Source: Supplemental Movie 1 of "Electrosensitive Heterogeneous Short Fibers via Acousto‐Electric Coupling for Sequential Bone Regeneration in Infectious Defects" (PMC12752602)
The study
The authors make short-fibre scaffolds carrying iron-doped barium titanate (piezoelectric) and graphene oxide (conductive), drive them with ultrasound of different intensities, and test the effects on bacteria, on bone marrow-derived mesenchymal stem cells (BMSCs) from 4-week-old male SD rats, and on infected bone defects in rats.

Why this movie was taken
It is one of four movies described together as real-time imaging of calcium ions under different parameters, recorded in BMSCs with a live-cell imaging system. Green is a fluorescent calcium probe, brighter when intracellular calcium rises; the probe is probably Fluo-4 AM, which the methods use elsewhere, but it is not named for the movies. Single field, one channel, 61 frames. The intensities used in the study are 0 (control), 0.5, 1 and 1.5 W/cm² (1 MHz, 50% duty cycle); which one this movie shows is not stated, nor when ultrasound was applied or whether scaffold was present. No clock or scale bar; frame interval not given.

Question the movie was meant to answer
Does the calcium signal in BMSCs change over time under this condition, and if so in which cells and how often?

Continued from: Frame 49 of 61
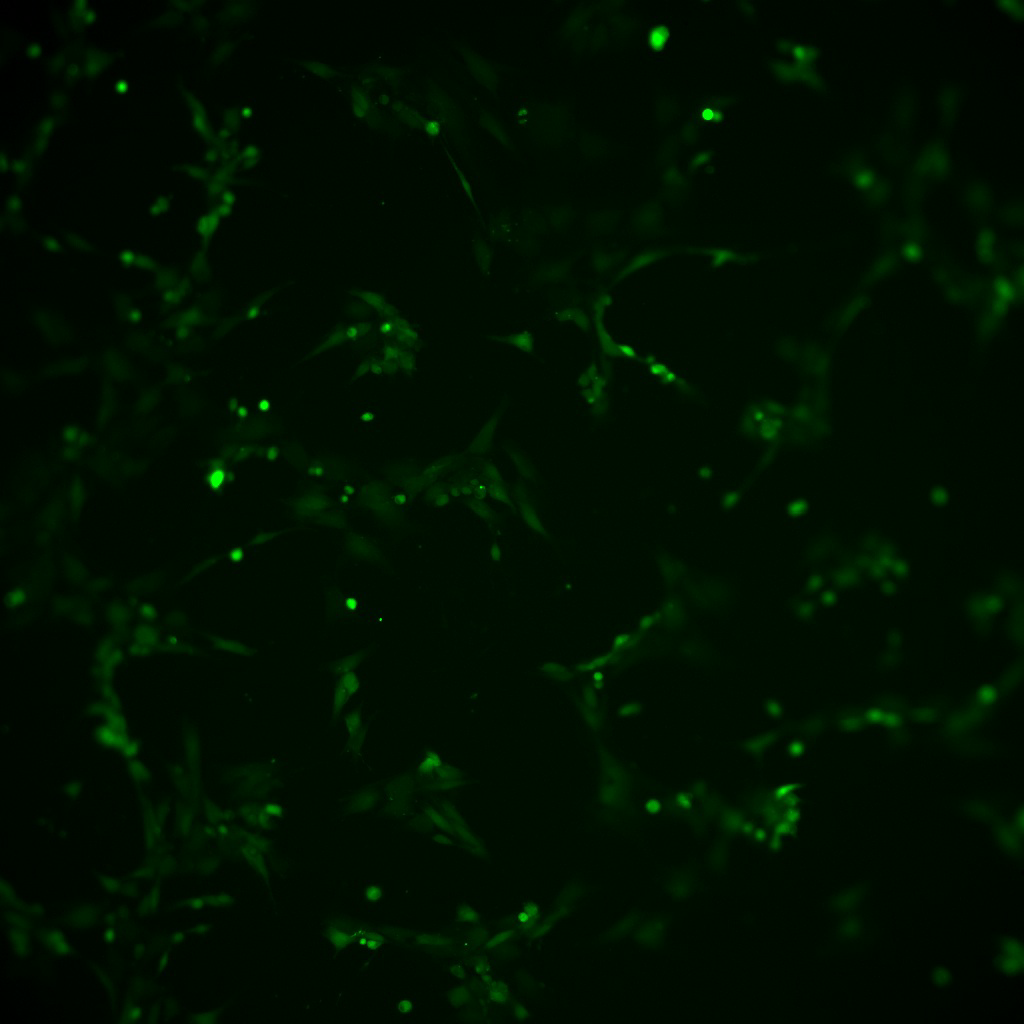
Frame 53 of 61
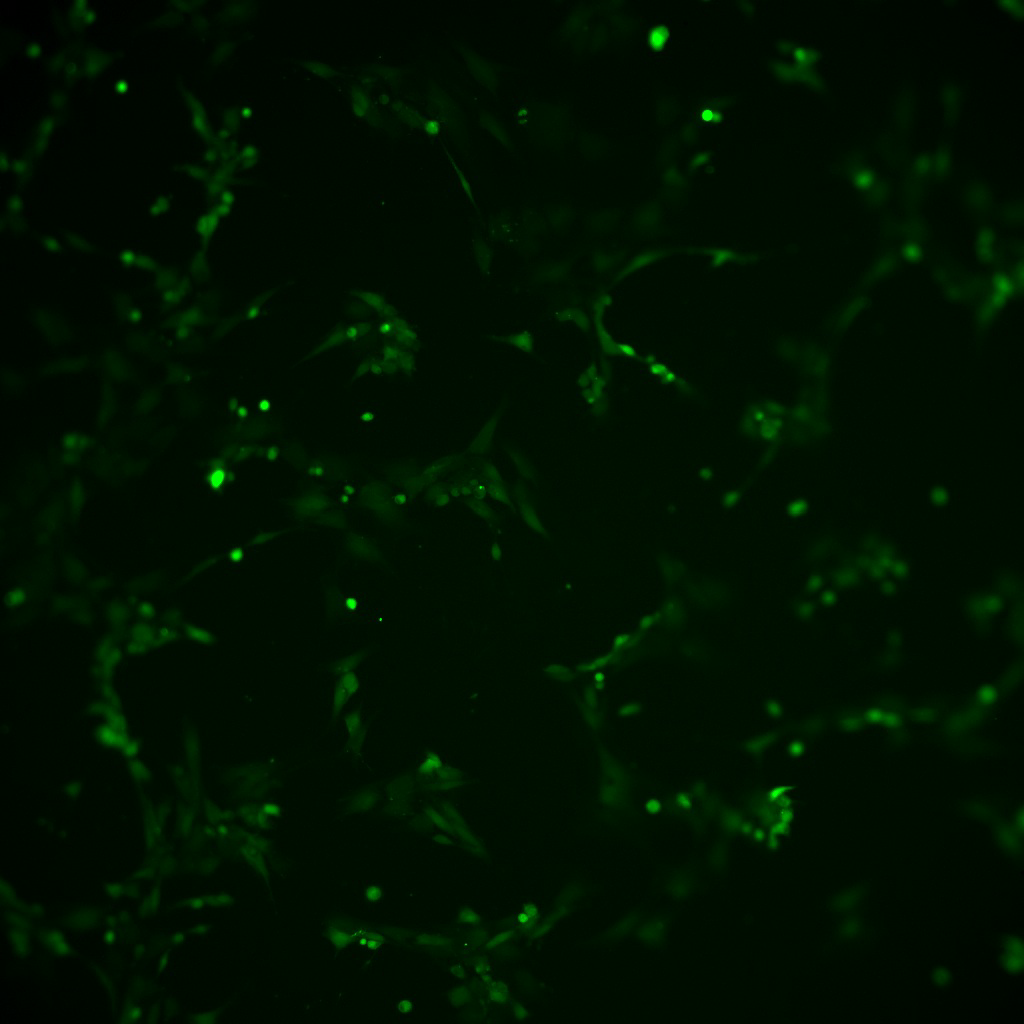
A BMSC now brightens as it lets go of the substrate, and this time the rise is more than packing of its dye. The spindle cell beside the left strand, which had begun to shorten its tip, withdraws its outer end and is hauled toward the strand over frames 50 to 53, ending as a short, blunt body beside it. Its peak brightness more than doubles and its total signal nearly doubles between frames 49 and 51, and it has begun to dim by frame 53 although it is still shortening. A thicker body concentrates dye but should not double the total, so calcium probably rises during the pull, by stretch-activated entry or store release. The fast pull and the brightening both begin at about frame 50, so neither can be called the cause.

In the lower-right cluster, the lifted edge draws in a little further. Its tip cell narrows into a bright crescent and still shows no falling phase, which again argues against a brief transient. A blurred cell in the upper-right network also appears to gather into smaller bodies.

Most other cells keep a steady baseline, and the neighbours of these cells do not flash, so contraction is not visibly spreading a calcium signal here.

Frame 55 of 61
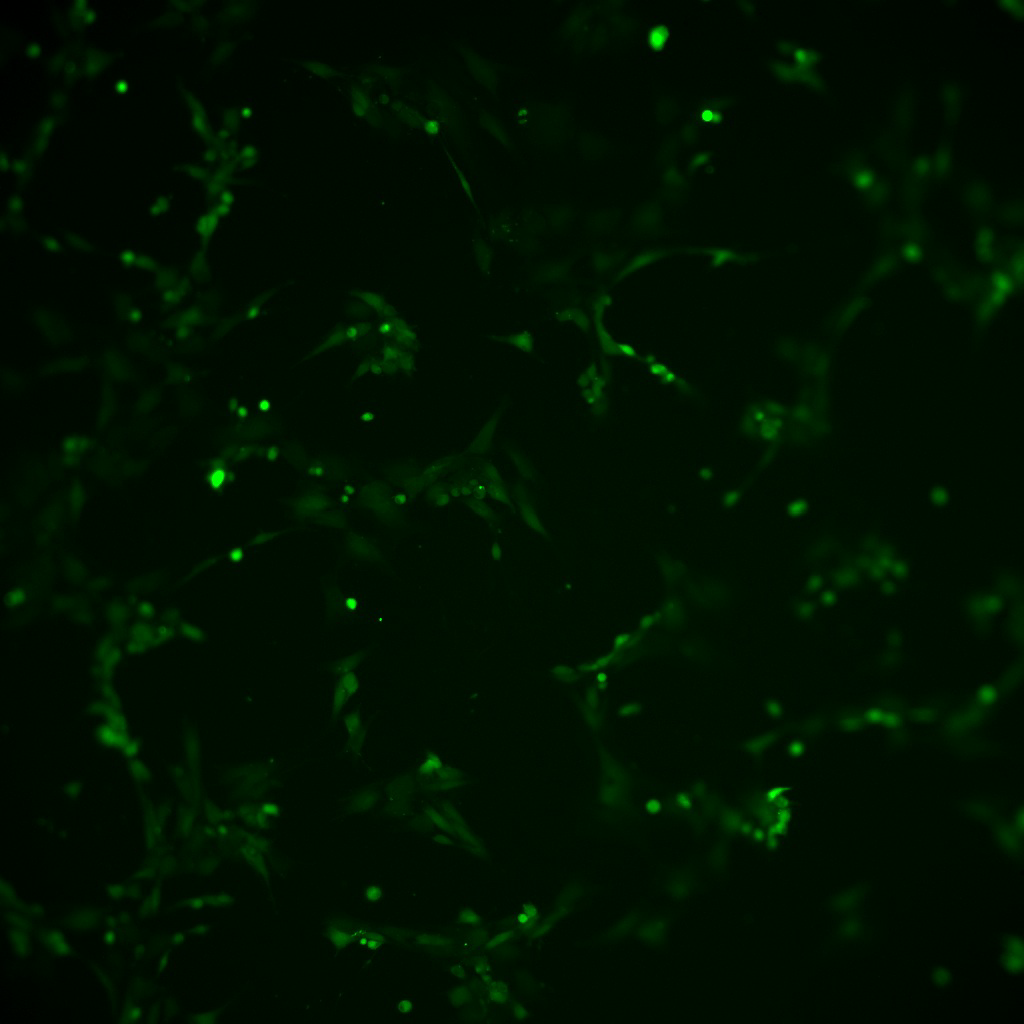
Little new calcium activity appears over this short interval: most BMSCs keep a steady baseline, and the main event is mechanical. The cell at the free end of the central strand shortens only slightly through frame 54, then pulls its outer tip inward by frame 55. A small round body attached just beside it shifts slightly in the same direction, suggesting that they are physically linked. Such a step fits an adhesion giving way under actomyosin tension, and neither body flashes, so a large calcium rise is not needed to explain the pull.

The short, blunt cell beside the left strand draws in further but dims, losing about a quarter of its peak signal by frame 55. Dye held in a compacting body would stay bright or brighten, so this looks like the falling phase of the rise that came with its pull, as pumps lower calcium again. The lower-right cluster also tightens a little, and its bright crescent persists. That still favours a lifted, thicker or damaged cell over a brief transient. No neighbour responds, so there is still no calcium spread or population-wide response.

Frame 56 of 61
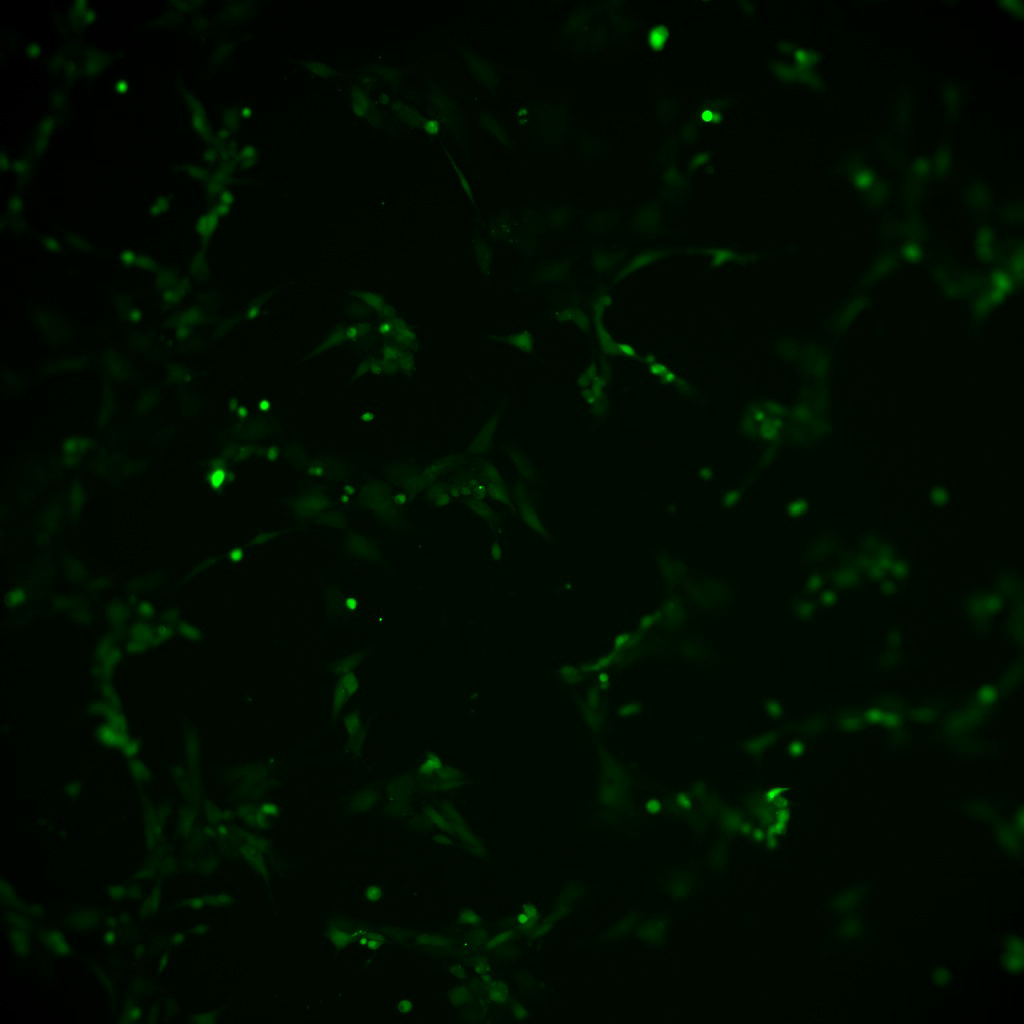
The end cell of the central BMSC strand is still retracting, so the pull that began by frame 55 was not a single step. Its outer tip draws further toward the strand and the cell becomes shorter and rounder, while the small round body beside it again shifts slightly the same way, which supports a physical link between them. Actomyosin tension is probably pulling the cell in as its remaining outer adhesions fail. The cell does not brighten as it compacts, so there is no sign of a calcium rise with the retraction, although a small or very brief one could be missed.

The other BMSCs show no clear transient. The bright crescent in the lower-right cluster persists unchanged, again unlike a brief calcium pulse. Faint cells look slightly dimmer, but the empty background darkens too, so this does not indicate falling calcium.

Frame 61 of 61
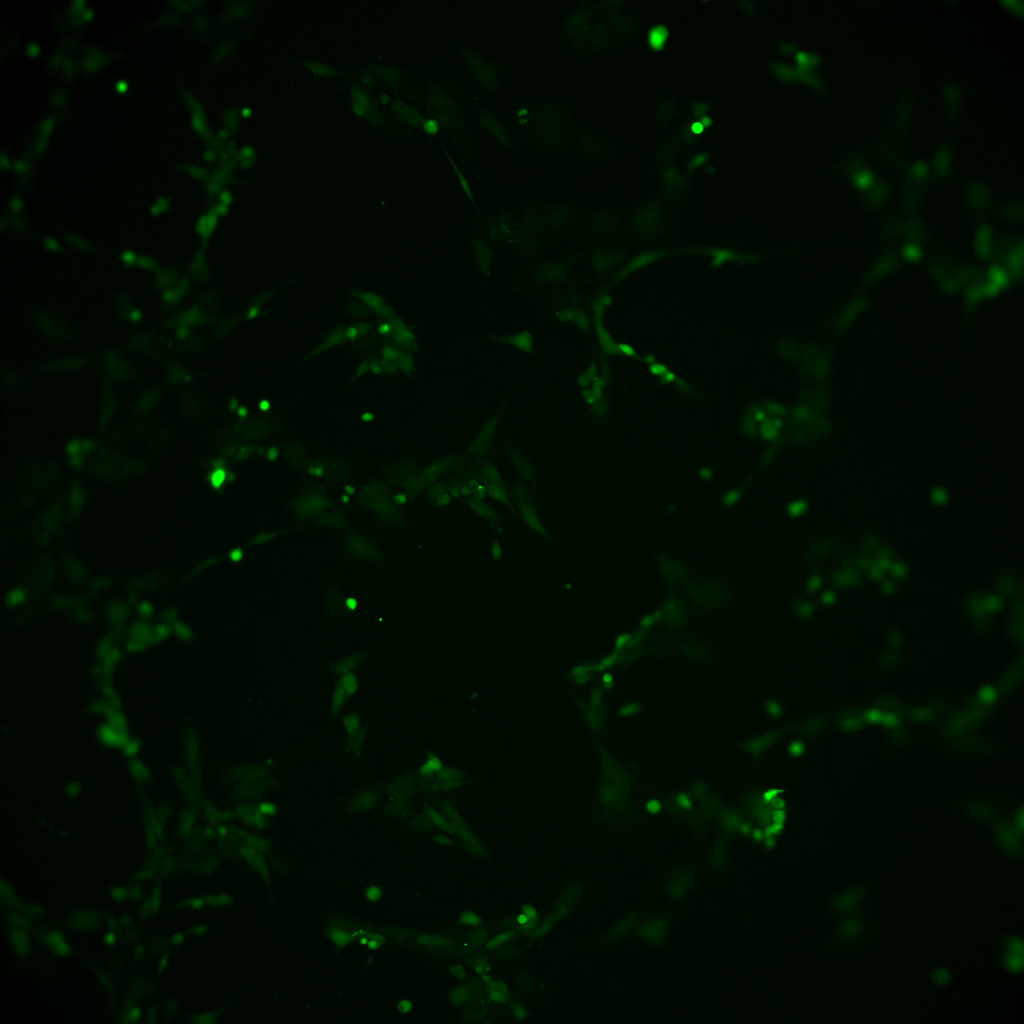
The BMSCs end the recording still losing their hold on the substrate, without a shared calcium response. A bright round cell in the upper network jumps toward nearby cells between frames 57 and 58, then creeps more slowly. A faint extension beside it is replaced by a more compact, dim body, so a thin attached neighbour probably recoiled and carried it along. Fast movement that slows fits release of stored tension when an adhesion fails. The round cell stays equally bright, though its signal may be too near saturation to show a further rise.

The cell in the central strand that flashed at frame 47 brightens again at frames 57 to 58, by about a quarter, and is back by frame 59 without moving. A second rise makes repeated calcium release or influx in this cell likely. The strand's end cell is still shortening at this time, so tension could have triggered it, but the earlier flash came before that pull. The end cell and the crescent cell draw in slightly, neither with a clear flash.

Across the movie most cells hold a steady baseline, with transients in a few cells and one local wave. Without the ultrasound timing or a control, neither the retraction nor these calcium events can be assigned to the treatment.

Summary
BMSCs keep cytosolic calcium low by pumping it out of the cell and into the endoplasmic reticulum. Channel opening or store release can raise it briefly, and actomyosin pulls continually against the adhesions that keep the cells spread. No clock is given, so times are frame numbers. Through frame 21 most cells held a steady probe signal, but a few fired alone: a small body beside a branch point flashed for a frame or two at 10 and 16, a cell in the upper left corner at 6 and 13, and an isolated round cell rose and fell around frame 12.

From about frame 22 the main change was mechanical. The upper cluster pulled in first, then the left strand (from 29), the lower-right cluster (from about 31, peeling from 44), the spindle cell beside the left strand (50 to 53) and the end cell of the central strand (clearly from 55). Adhesions probably failed under tension. Calcium rose during some pulls: as a local wave in the left strand (29 to 36), at the edge of a cluster between the upper and central ones (39) and in the spindle cell (51). Many spread cells never contracted or flashed, and no wave crossed the field.

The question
Yes, in a minority of cells. Most BMSCs show no visible calcium change, and transients shorter than the frame interval could be missed. The clearest events are in cells that do not move: the small body (10, 16, weaker at 25 and later), the corner cell (6, 13, 24, 29) and a central-strand cell (47, smaller at 57 to 58). The left-strand wave involves at least eight cell bodies. Repeats come irregularly, some 5 to 11 frames apart, so no single frequency fits. In cultured human mesenchymal stem cells, spontaneous oscillations are also asynchronous and limited to some cells (PMC5397732). The companion movies, whose conditions are also unstated, range from almost no such flashes (Movie 2) to scattered ones (Movies 3 and 4). With ultrasound timing and intensity unknown, the movie cannot say whether treatment changed calcium.

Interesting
1. Progressive, patchy contraction marks this movie out: the upper and lower-right clusters compact while the central cluster stays largely spread, and cells in the three companion movies hardly change shape. The difference is clear, its cause uncertain; stimulation, light dose or a weakly attached culture are candidates. Traction force microscopy, myosin or Rho-kinase inhibition, and unstimulated and low-light controls would test it.

2. The left strand carries a local calcium wave: one contracting cell brightens first, its neighbours one to three frames later, and nearly all recover by about frame 37. Confidence in a calcium rise is fairly high, because a nearly stationary neighbour doubles and recovers; the trigger and the route between cells are unknown. Faster imaging with a calcium-insensitive reference dye, gap-junction block, ATP breakdown by apyrase, and Piezo1 block would separate them.

3. The crescent-shaped cell at the edge of the lower-right cluster stays bright from about frame 44 to 61. It may have lifted into focus, or be damaged and unable to clear calcium. The persistence is clear, but lifting seems likelier than damage. Z-stacks with a membrane-integrity dye and annexin V would decide.

